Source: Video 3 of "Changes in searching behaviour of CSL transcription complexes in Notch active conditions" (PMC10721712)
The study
The authors use single molecule localisation microscopy in live Drosophila third-instar larval salivary glands, dissected and mounted for imaging, to follow CSL and its partner proteins in nuclei with or without Notch activity. These nuclei are large and contain polytene chromosomes.

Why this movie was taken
It is an example of the raw data for CSL without Notch activity (control glands, UAS-LacZ driven by 1151-Gal4). CSL carries a HaloTag and is expressed at endogenous levels from a genomic rescue construct. A limiting dose of red TMR Halo ligand (10 nM, 15 min) labels only a sparse subset, so that single molecules can be detected as spots. Single greyscale panel, bright on dark; the nuclear outline is not marked. Exposure 50 ms, continuous illumination; a companion movie uses 10 ms. The printed clock runs from 0 to 50 s; many frames in the file are repeats. Scale bar 10 µm.

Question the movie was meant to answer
How do individual CSL molecules behave in a nucleus where Notch signalling is inactive: where do they appear, how long do they stay visible, and how do they move?

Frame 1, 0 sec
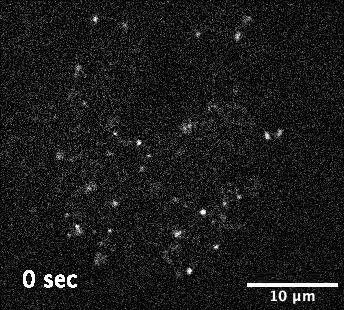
CSL (Suppressor of Hairless in flies) is the DNA-binding protein through which Notch controls its target genes. From other work, without Notch activity CSL partners with co-repressors such as Hairless. When Notch is cleaved, its intracellular domain enters the nucleus and joins CSL and Mastermind to activate transcription. CSL is thought to exchange on DNA continually, alternating between diffusion through the nucleoplasm and binding to chromatin. Salivary gland nuclei suit this question because their polytene chromosomes align many copies of each locus, multiplying the available sites.

This control gland has no Notch activity, so the movie probes CSL's baseline behaviour. The sparse HaloTag labelling leaves most CSL dark, so empty regions do not mean CSL is absent. Roughly thirty spots scatter over about 25–28 µm, a spread that fits one large polytene nucleus, and no single locus clearly dominates. Some molecules give compact, bright spots, as expected if they stayed nearly still during the 50 ms exposure, probably held on chromatin. Others form dim, smeared patches, probably because they moved during the exposure, although lying out of focus would look similar. CSL therefore seems to be in a mixture of mobile and retained states, but one frame cannot show residence times; later frames must show which spots persist, move or vanish, with bleaching also able to end a signal.

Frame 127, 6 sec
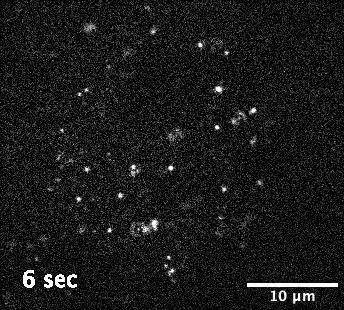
CSL turns over quickly across this nucleus, but a minority of molecules stay put for seconds. Of about sixty signals detectable at 0 s, roughly a quarter are still there at 1 s and only three at 6 s, while others have appeared elsewhere. That fits brief binding and release, with molecules diffusing in and out of focus, though bleaching could also end some signals.

Against this turnover, a compact spot in the lower-left part of the nucleus keeps its position through all 6 s, within about 0.1 µm. Two others, one left of centre and one on the right side, hold from about 2 s and 3 s onward. Such confinement is best explained by binding to nearly immobile chromatin, although successive molecules visiting one site could look alike.

CSL also avoids one round region, about 7–8 µm wide, in the upper centre: no clear signal appears in it, against about forty in equal areas on either side. It is probably the nucleolus. From 3 to 5 s, several molecules form an oblique row beside it, perhaps tracing part of a polytene chromosome; by 6 s the row has largely dispersed.

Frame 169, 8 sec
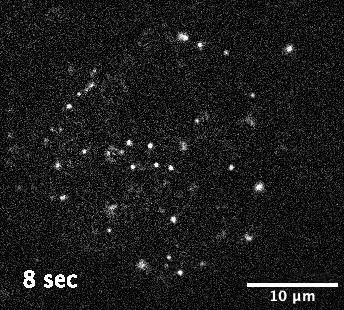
CSL is still exchanging quickly across most of the nucleus, but several individual molecules have now stayed in place for the whole 2 s. The spot low on the left, present since 0 s, survives to 8 s. Two spots near the centre, two at the upper edge and a close pair near the lower edge also hold their positions to within about 0.1 µm. A further molecule appears between the central two at about 7 s and then stays. Free diffusion would carry a protein away within a fraction of a second, so these are probably bound to chromatin, which shows that CSL can bind for seconds without Notch activity. Their scatter suggests many sites rather than one hub.

A ring-like patch in the right half stays put from 6 to about 8 s, as a retained molecule outside the focal plane would, so some of the dim, spread-out signals come from held CSL rather than moving CSL. Most other spots last under a second, through release, movement out of focus or bleaching.

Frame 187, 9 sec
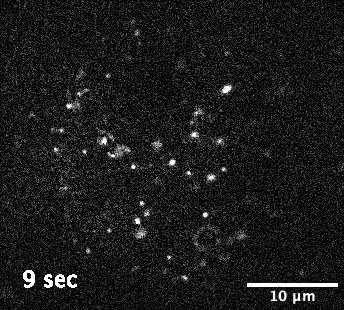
CSL molecules are leaving chromatin at different times, even from sites where they had been held for seconds. Of the three spots lined up near the centre at 8 s, the middle one fades first, the right one then disappears, and the left one stays put to 9 s. A new spot then appears about 0.6 µm from the right-hand site, either another molecule arriving or the same one rebinding nearby. The faint spot low on the left has now lasted 9 s, so a few associations are long even without Notch activity, unless molecules are replacing one another there.

New binding probably begins too: a spot in the lower right half appears just after 8 s and holds its place. Other molecules shift by 0.5 µm or more while staying visible, which suggests slow or confined movement between freely diffusing and bound. A faint ring in the lower right also stays still, again as expected for a retained molecule out of focus. Bleaching could explain some losses.

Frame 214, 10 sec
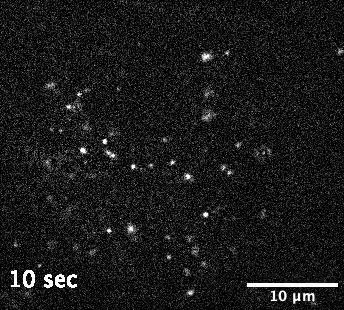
CSL's slow and fast populations separate further over this second. The faint spot low on the left has now lasted 10 s, and the left-hand spot of the central trio also keeps its place. The spot that appeared in the lower right half just after 8 s stays fixed to 10 s, which supports the guess that it was a new binding event. By contrast, the bright molecule at the upper right at 9 s is gone almost at once.

Two neighbours below the centre behave differently. The upper one holds still at steady brightness and then vanishes abruptly, as expected for release or bleaching of a single dye. The lower one drifts by a few tenths of a micrometre; a brighter signal then appears close by, perhaps two molecules overlapping.

Another molecule arrives at the upper right, stays compact, then blurs in place while bound spots elsewhere remain sharp. It probably moved in depth or loosened locally, though a second molecule could have replaced it.

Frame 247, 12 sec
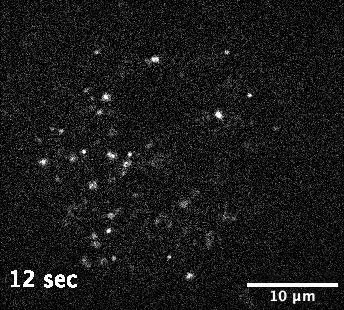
Several CSL molecules remain held at separate sites while others are released one by one, so long binding without Notch activity is not confined to one locus. The left-hand member of the central trio, held since about 2 s at nearly constant brightness, vanishes between one image and the next as the interval opens, as release or bleaching of a single molecule would appear. Compact spots low on the left, left of centre, near the lower edge and at the upper right keep their places. The low-left one brightens for under a second near 11 s, probably because a second molecule visits nearby.

At the upper left, one molecule held since about 8 s disappears just after 12 s. Two neighbours have sat about 0.9 µm apart since about 4 s. The fainter one stays, which argues against a shift of the whole region. The brighter one drops out for about 0.1 s at 11.4 s and returns at the same place, so dye blinking or a second molecule visiting could mimic one residence.

Left of centre, two signals about 1 µm apart appear in turn after about 11 s and persist, probably new binding. On the right, by contrast, a focus-blurred ring vanishes and most molecules are brief.

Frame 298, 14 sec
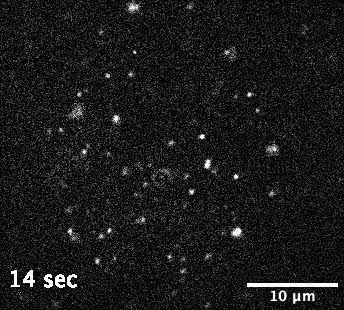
CSL's long-lived binding is spread across much of the nucleus while the rest of the population keeps exchanging. At least six molecules hold position through the whole 2 s: low on the left, left of centre, at the left side, near the lower edge, and two at the upper right. If the low-left spot is still the same molecule, it has now lasted 14 s without Notch activity, though replacement remains possible.

New retention also begins. Molecules appear at the upper left and right of centre by about 13 s and stay fixed to 14 s, probably after binding chromatin. Conversely, one near the centre stays compact into 13 s, then vanishes, by release or bleaching.

Right of centre, bright signals shift by 0.5–1.5 µm between sightings, so they are either mobile CSL or successive visitors. Total spot numbers remain similar despite continuous illumination, suggesting that labelled CSL entering focus offsets losses, with no dominant hub.

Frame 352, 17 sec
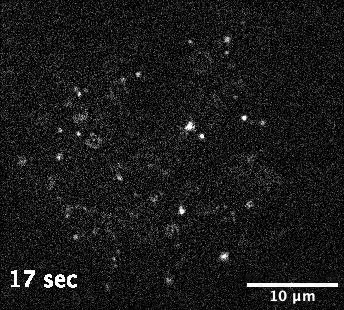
CSL molecules held on chromatin are now leaving one at a time, while others stay and at least one new association begins. The main loss is low on the left: the spot followed since 0 s vanishes within about 0.2 s at 16.7 s, ending an occupancy of nearly 17 s without Notch activity. The lower-edge molecule goes at about 15.4 s and one left of centre at about 16 s. Another in the right half disappears abruptly at 17 s after holding steady brightness. Because neighbouring molecules remain sharp, these look like separate releases or bleaching events.

The compact molecule right of centre keeps its place throughout, as does a fainter one at the left side, held since about 5 s. A molecule on the left, apparent by 15 s, remains fixed to 17 s, probably a new binding event.

At the upper left, two molecules held since about 4 s stay while brief visitors join them in a short row, perhaps on one polytene segment. A faint upper-right signal falls to about half its brightness near 15 s but keeps its place, as if one of two molecules left or it moved in depth. Below centre, bright signals jump by up to a few micrometres, so they are mobile or successive molecules.

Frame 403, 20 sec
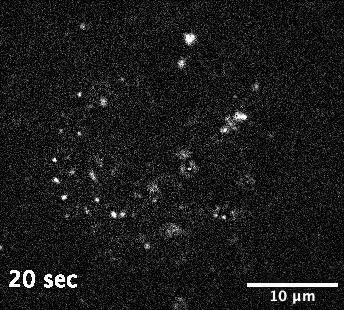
CSL still shows distinct retained and mobile behaviour without Notch activity, and this interval adds several multi-second associations. Three compact molecules, at the upper left, left side and mid-left, hold their places throughout while neighbours come and go, as expected for chromatin binding. The upper-left and left-side ones have now been in place for about 15 s. The faint partner of the upper-left one is lost at 20 s after a similar stay, by separate release or bleaching. Another molecule on the left joins at about 18 s and remains to 20 s. A further signal there shifts by about half a micrometre before settling, either local movement or a second molecule.

On the right, one molecule stays fixed at steady brightness for over 2 s, until bright signals crowd around it in an oblique row along the line where a row formed at 3–5 s. One at the far right persists for over a second and then vanishes, by release or bleaching; a neighbour is lost sooner.

Some retained CSL probably lies outside the focal plane: a diffuse patch below centre stays put throughout, and a ring with a bright middle appears near the centre by 19 s and holds. Most brighter signals elsewhere remain transient.

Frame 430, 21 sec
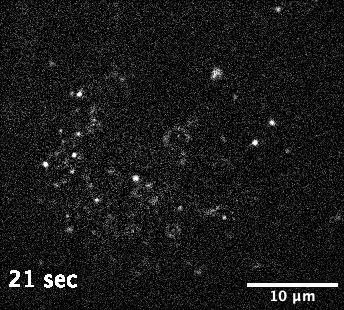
Some CSL molecules keep their hold on chromatin while others bind, leave or pass through, so retention and exchange run side by side without Notch activity. Three compact molecules, at the upper left, mid-left and lower left, stay in place throughout, as does a fainter one nearby. The bright signals at the far left at 20 s are replaced, and one new signal there wanders by about half a micrometre.

In the lower right half, two molecules about 1 µm apart share a similar position until midway, when one is lost while its neighbour stays. Independent release or bleaching explains this better than a local shift of chromatin.

New retention probably starts on the left, where a molecule appears and stays to 21 s. At the far right, another arrives, shifts by about 0.7 µm, then holds, perhaps local searching before binding, or a second molecule.

The oblique row disperses within a fraction of a second, so no hub is held together there; its position on the line used at 3–5 s still suggests that molecules keep landing on one chromosome segment. The ring near the centre vanishes by about 20.7 s and another appears about 3 µm away, probably a different molecule off focus. The out-of-focus patch below centre remains.

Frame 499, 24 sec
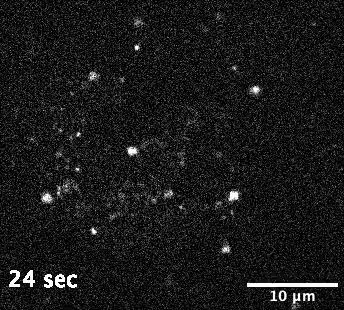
CSL keeps some associations well beyond 3 s, while others end one by one and new ones begin. Of the three compact molecules on the left, only the mid-left one still holds its place at 24 s. The upper-left one is lost at about 23 s, after about 19 s at one site, and the lower-left one soon after. The mid-left one's faint neighbour, there since about 5 s, stays, so release or bleaching explains these losses better than movement of the chromosome.

Low on the left, a molecule appears by 22 s, stays fixed for over 2 s and then disappears. A bright signal about 1.6 µm away appears at about 23 s and remains. It lands on or beside a faint signal that has marked this spot since 0 s, so nearby sites are probably being occupied together.

Faint signals at upper left of centre and below centre also hold position. Two brighter signals, at the lower right and upper left, stay near their sites from about 23–24 s but look ring-like or diffuse, probably retained CSL off the focal plane. Most other bright signals are replaced between sightings, and the second ring near the centre is gone by about 23 s.

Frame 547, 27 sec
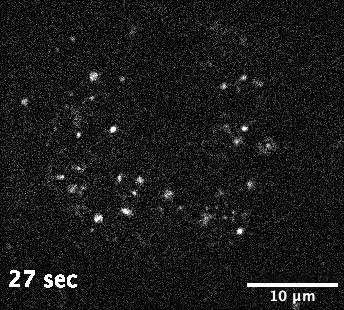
CSL keeps binding and leaving at many sites without Notch activity, and a few associations now last well over 10 s. The mid-left molecule, in place since about 15 s, still holds at 27 s. Its faint upper neighbour is lost at about 25 s after roughly 20 s, so even long stays end independently. A faint partner below the mid-left molecule, a faint pair at the lower right and the out-of-focus patch below centre stay. The diffuse upper-left signal has also kept its position since about 23 s, which supports retained CSL off the focal plane, although replacement at any site remains possible.

Losses differ in form. The lower-right molecule stays steady into 26 s and then vanishes in one step, by release or bleaching. The low-left one dims by about 26 s but leaves a faint signal close to the one already there, as expected if an overlapping molecule left.

New retention probably begins at the right, where one molecule holds from about 26 s and a second joins it. Left of centre, a compact signal holds briefly, then one appears about 2 µm away, either a hop or a different molecule. Most brighter signals near the centre last under a second or so.

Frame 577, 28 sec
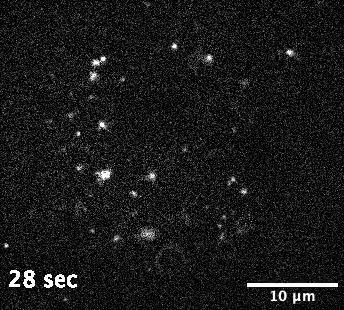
CSL's longer associations continue, but they are ending one at a time. The mid-left molecule holds, now at about 13 s, as do the upper-left one, a faint neighbour of it, and a compact one below centre. By contrast, the bright low-left molecule stays fixed and then drops away within about 0.3 s, as release or bleaching of a single dye would appear. The lower-right one also keeps steady brightness for a second and is lost within about 0.1–0.2 s; the out-of-focus patch below centre fades by 28 s.

New retention probably begins at left of centre, where a bright signal appears midway and stays, perhaps with a second molecule overlapping it. Above it, one molecule disappears and another settles about 1.2 µm away, a hop or a replacement. Near the centre a signal shifts by about 0.5–1.2 µm between sightings, suggesting slowly mobile CSL or successive visitors.

The two right-hand molecules are lost in turn by about 28 s, so the binding I proposed there lasted only just over a second. A nearly fixed spot at the far lower left may lie outside the nucleus, a caution that immobility alone does not prove chromatin binding.

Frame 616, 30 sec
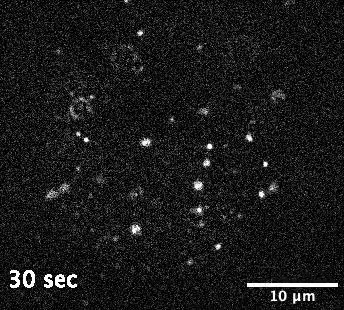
CSL is giving up two of its stronger associations on the left while new ones begin on the right. The bright left-of-centre molecule stays fixed into 30 s and then disappears within 0.1 s. The molecule above it follows about half a second later, equally abruptly after more than 2 s at constant brightness. Because the mid-left molecule nearby does not move, these are probably separate releases or bleaching events. That molecule, if still the one that appeared at about 15 s, has lasted over 15 s. Its faint partner below and a low-left molecule also persist, both dimmer than their neighbours.

In the right half, three molecules arrive after 29 s and hold for roughly 0.7–1 s, probably after binding chromatin. One near the centre does so only briefly, while signals above it shift by up to 1 µm between sightings, either slow movement or successive visitors.

At 30 s, four bright molecules form a row right of centre, but only the lowest was there earlier, so the row alone is not evidence of a hub.

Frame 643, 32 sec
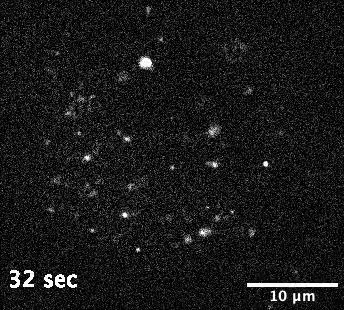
CSL is exchanging molecules at many sites while a few remain held, still without Notch activity. One molecule at the right side stays bright and fixed throughout, as expected for chromatin binding. The mid-left site, occupied since about 15 s, keeps nearly the same position and brightness, apart from a brief rise near 31 s when another molecule probably overlapped it, so a single stay of about 17 s is likely. Two fainter long stays end near 31 s: one at the upper left of centre after about 13 s, and the mid-left molecule's partner below after about 9 s.

Near the centre, a bright molecule holds its place until shortly before 32 s and then vanishes. Another signal lies about 2 µm to its left, but a diffuse signal was already near there, so a hop is not the simplest reading. Near the lower edge, one retained molecule disappears while a neighbour about 2 µm away appears and stays for over a second, probably separate release or bleaching and new binding.

At the upper left of centre, a signal dims and then brightens strongly in place, perhaps by refocusing or a second molecule arriving. The row seen at 30 s breaks up, its lowest member lasting longest.

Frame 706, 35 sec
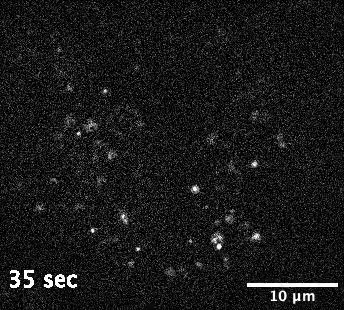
CSL keeps some molecules in place for the full 3 s, while its brightest signals are mostly brief. Three compact molecules, at mid-left, low left and near the lower edge, stay fixed to within about 0.1 µm, as expected for chromatin binding. The mid-left one, occupied since about 15 s, is now about 20 s old and keeps the same brightness, which favours one molecule over a string of replacements. A second molecule settles near the lower edge just after 32 s and also stays. In the faint lower-right pair, one member is lost at about 32 s, after some 13 s, and another signal appears 0.9 µm away while its dim partner stays.

By contrast, the right-hand molecule leaves its site soon after 32 s, and later bright signals nearby shift by 0.8–1.7 µm, either mobile CSL or successive visitors. The bright upper molecule turns ring-like in place, then dims and is lost, which favours movement in depth. Retained molecules below centre on the left and near the lower right last into about 33 s before release or bleaching.

New binding probably begins at the upper left and right side, where molecules hold from about 34 s.

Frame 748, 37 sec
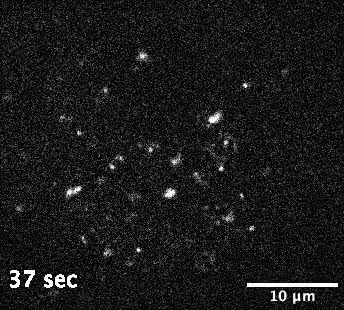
CSL continues to mix durable binding with rapid exchange without Notch activity. Compact molecules at mid-left and near the lower edge stay fixed throughout, as do the lower-right signals and the upper-left molecule that began holding at about 34 s, whose brightness is unchanged. If the mid-left site still carries the molecule that appeared at about 15 s, its stay is about 22 s, although replacement remains possible.

Losses are staggered: the low-left signal falls to a dim one at the same place by 36 s, as if one of two overlapping molecules left; the bright lower-right one vanishes without dimming first, and the right-side one follows, by release or bleaching. New binding probably begins just after 35 s near the lower-right pair, where a molecule holds for nearly 2 s, and later at the upper right.

Near the centre, a dim signal roughly doubles in brightness in place by 37 s, most simply through a second arrival, or by refocusing. Two bright signals at 37 s, on the left and right of centre, are elongated, perhaps CSL moving during the exposure or neighbours overlapping.

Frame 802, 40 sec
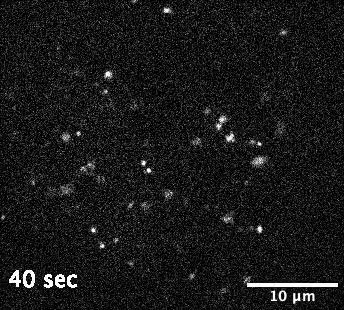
CSL keeps a few associations while new ones form and others end, again without Notch activity. The mid-left molecule stays fixed throughout at unchanged brightness; if it is the one that appeared at about 15 s, it has lasted about 25 s, though replacement is possible. The upper-left one also holds, now at about 6 s, as does one near the lower edge since 32 s.

The bright signal below centre falls back by 38 s to a dim one at the same place, which lasts to 40 s. A retained molecule off focus, briefly joined by another, would explain this; movement in depth is less certain. Near the centre, a compact molecule appears at about 38.7 s and stays at nearly steady brightness to 40 s, probably new binding, and a neighbour appears 1 µm away.

In the lower-right group, the compact member is lost after 39 s while a diffuse partner stays, through separate release or bleaching. New binding probably begins low on the left and at the right side, where molecules hold for 1–2 s. Both elongated signals were brief.

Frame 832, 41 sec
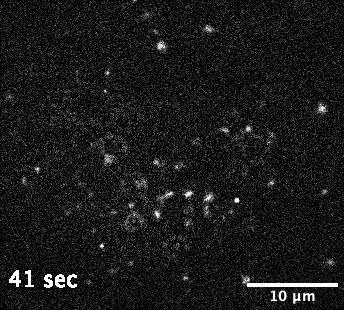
CSL molecules held on chromatin are again lost separately while new ones take up positions. The longest association ends here: the mid-left molecule, in place since about 15 s at nearly constant brightness, vanishes in one step just after 40 s. After about 25 s, bleaching could end it as well as release. A compact molecule low on the left stays fixed throughout, as does a faint one at the upper left. The latter's bright upper neighbour drops to a dim, compact signal at the same place, which is simplest if overlapping molecules were released or bleached. Right of centre, a bright molecule keeps its site for most of the interval, then disappears by about 41.4 s.

Of the central pair, one molecule is lost early and the other later, while a third appears about 1 µm away and remains, either new binding or a short hop. Near the lower edge, a molecule arrives, holds for about a second and is gone, probably a brief binding event.

A ring-like signal below centre on the left keeps its place, probably retained CSL off focus. The row of four bright signals at 41 s is mostly new. Some signals there stretch into streaks about 2.5 µm long in single images, either CSL moving during the exposure or neighbours overlapping, so the row does not establish a hub.

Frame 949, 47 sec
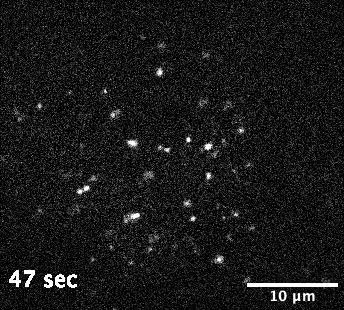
Most CSL molecules turn over during these 6 s, but a few sites stay occupied, so long residence and rapid exchange still run side by side without Notch activity. The faint upper-left molecule keeps its place throughout; if it is the one first held at about 34 s, it has lasted 13 s, though replacement is possible. Its compact upper neighbour is lost between 44 and 45 s while it stays, which points to separate release or bleaching. A faint pair in the lower right half also holds from 42 to 47 s.

Near the top, a bright signal drops by 43 s to a dim one that keeps its site to 47 s, through loss of one overlapping molecule or movement in depth. On the left, CSL appears at one position at 45 s, about 0.8 µm away at 46 s, and near both at 47 s, so at least two molecules use adjacent sites.

The row seen at 41 s has dispersed by 42 s. Bright molecules are scarce at 44 s but numerous again by 47 s, so bleaching has not exhausted labelled CSL.

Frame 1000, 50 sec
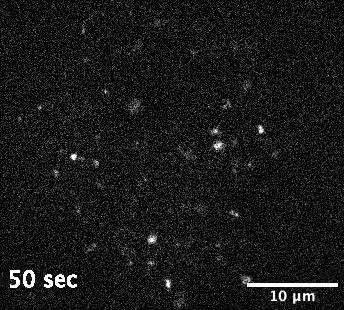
CSL ends the recording as it began: without Notch activity, most molecules exchange quickly while a minority stay put for seconds. The faint upper-left molecule still holds at 50 s, about 16 s after it was first followed if it is the same one. A faint one near the lower edge has kept its place since about 32 s, some 18 s, with little change in brightness. At the lower right, one of the faint group holds too, marking a site occupied since about 42 s.

A complete association is probably visible just below centre: a compact molecule appears soon after 47 s, stays within about 0.15 µm for some 2 s and is gone by 50 s, through release or bleaching. Near the lower edge, a bright signal drops to a dim one at the same place, as if one of two overlapping molecules left. On the right, a ring-like signal stays put for about a second, probably retained CSL out of focus.

The adjacent left-hand sites are empty by 48 s, so paired occupancy was brief. The round region in the upper centre is still almost free of CSL. Bleaching and replacement mean visible durations are not true residence times.

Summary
CSL searches the nucleus and binds chromatin intermittently even when Notch is inactive. Sparse HaloTag labelling shows only a fraction of it. Throughout 0–50 s, most signals come and go within a second: about 4% of appearances last 1 s or more and about 0.6% last 5 s. This is as expected for diffusion through the focal plane and brief binding. A minority stay within about 0.1–0.2 µm for many seconds, probably on polytene chromatin: low left from 0 to 17 s, upper left from 4 to 23 s, the left side from 5 to 25 s, mid-left from 15 to 40 s, near the lower edge from 32 to 50 s, and upper left again from 34 to 50 s. The mid-left signal keeps nearly one brightness and ends in a single step, so one molecule is the simplest reading there; at other sites replacement could lengthen the stay. Neighbours are usually lost at different times, which fits separate release or bleaching rather than chromosome movement. CSL is nearly absent from a round region about 7–8 µm wide in the upper centre, probably the nucleolus. Labelled molecules remain numerous at 50 s, so CSL entering focus probably offsets much of the bleaching.

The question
The movie answers this partly. Where: CSL appears at many scattered sites over about 25 µm, but not evenly. About 36 signals arise in the central part of the round void over 50 s, against 350–390 in equal areas elsewhere. Over 0–20 s signal accumulates along an oblique line beside the void, where rows formed at 3–5 and 20 s, probably a polytene segment. The rows themselves dispersed, and no single locus dominates. How long: most signals last under a second, some 2–8 s, and a few sites stay occupied for 14–25 s. How they move: some are nearly fixed, others shift by 0.5–1.5 µm between sightings, and many are too brief to follow. True residence times and diffusion rates cannot be read by eye, because bleaching, focus and replacement interfere and 50 ms blurs fast molecules. In the companion Notch-active movie, averaging over time reveals a compact CSL bar near the nuclear centre that has no match here, and about 7% of appearances last 1 s or more. With one nucleus each, this only hints at a Notch effect, though earlier work did find a CSL band at E(spl)-C when Notch is on (PMC5855320).

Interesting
1. Some sites stay occupied for 14–25 s without Notch. Earlier work in these glands inferred residence times of 0.5–2 s for CSL with Notch off, with few stationary tracks (PMC5855320), whereas mammalian CSL in HeLa cells stayed about 250 s at specific sites (PMC11787368). A rare stable class, perhaps with co-repressors, could reconcile these. I am fairly sure of the occupancy, and moderately sure that the mid-left stay is one molecule. Test: time-lapse imaging with dark intervals, bleaching correction from a histone-Halo control, and DNA-binding-defective or Hairless-binding-defective CSL.

2. Some sites may be reused. Low on the left, faint signals mark two positions about 0.25 µm apart for most of 0–43 s, and extra brightness is added there at 23–26, 33–35 and 39–40 s. Two positions 0.8 µm apart are also used in turn at 45–47 s. Aligned polytene copies could offer clustered sites. Confidence is low, since chance, focus or blinking could do this. Test: compare recurrence with randomised positions, and co-image a tagged target locus such as E(spl)-C.

3. Some signals shift by about 0.5–0.7 µm and then hold (18–21 s), perhaps local searching before binding. Confidence is low, because two molecules could look the same. Test: sparser labelling, 10 ms tracking and three-dimensional localisation.

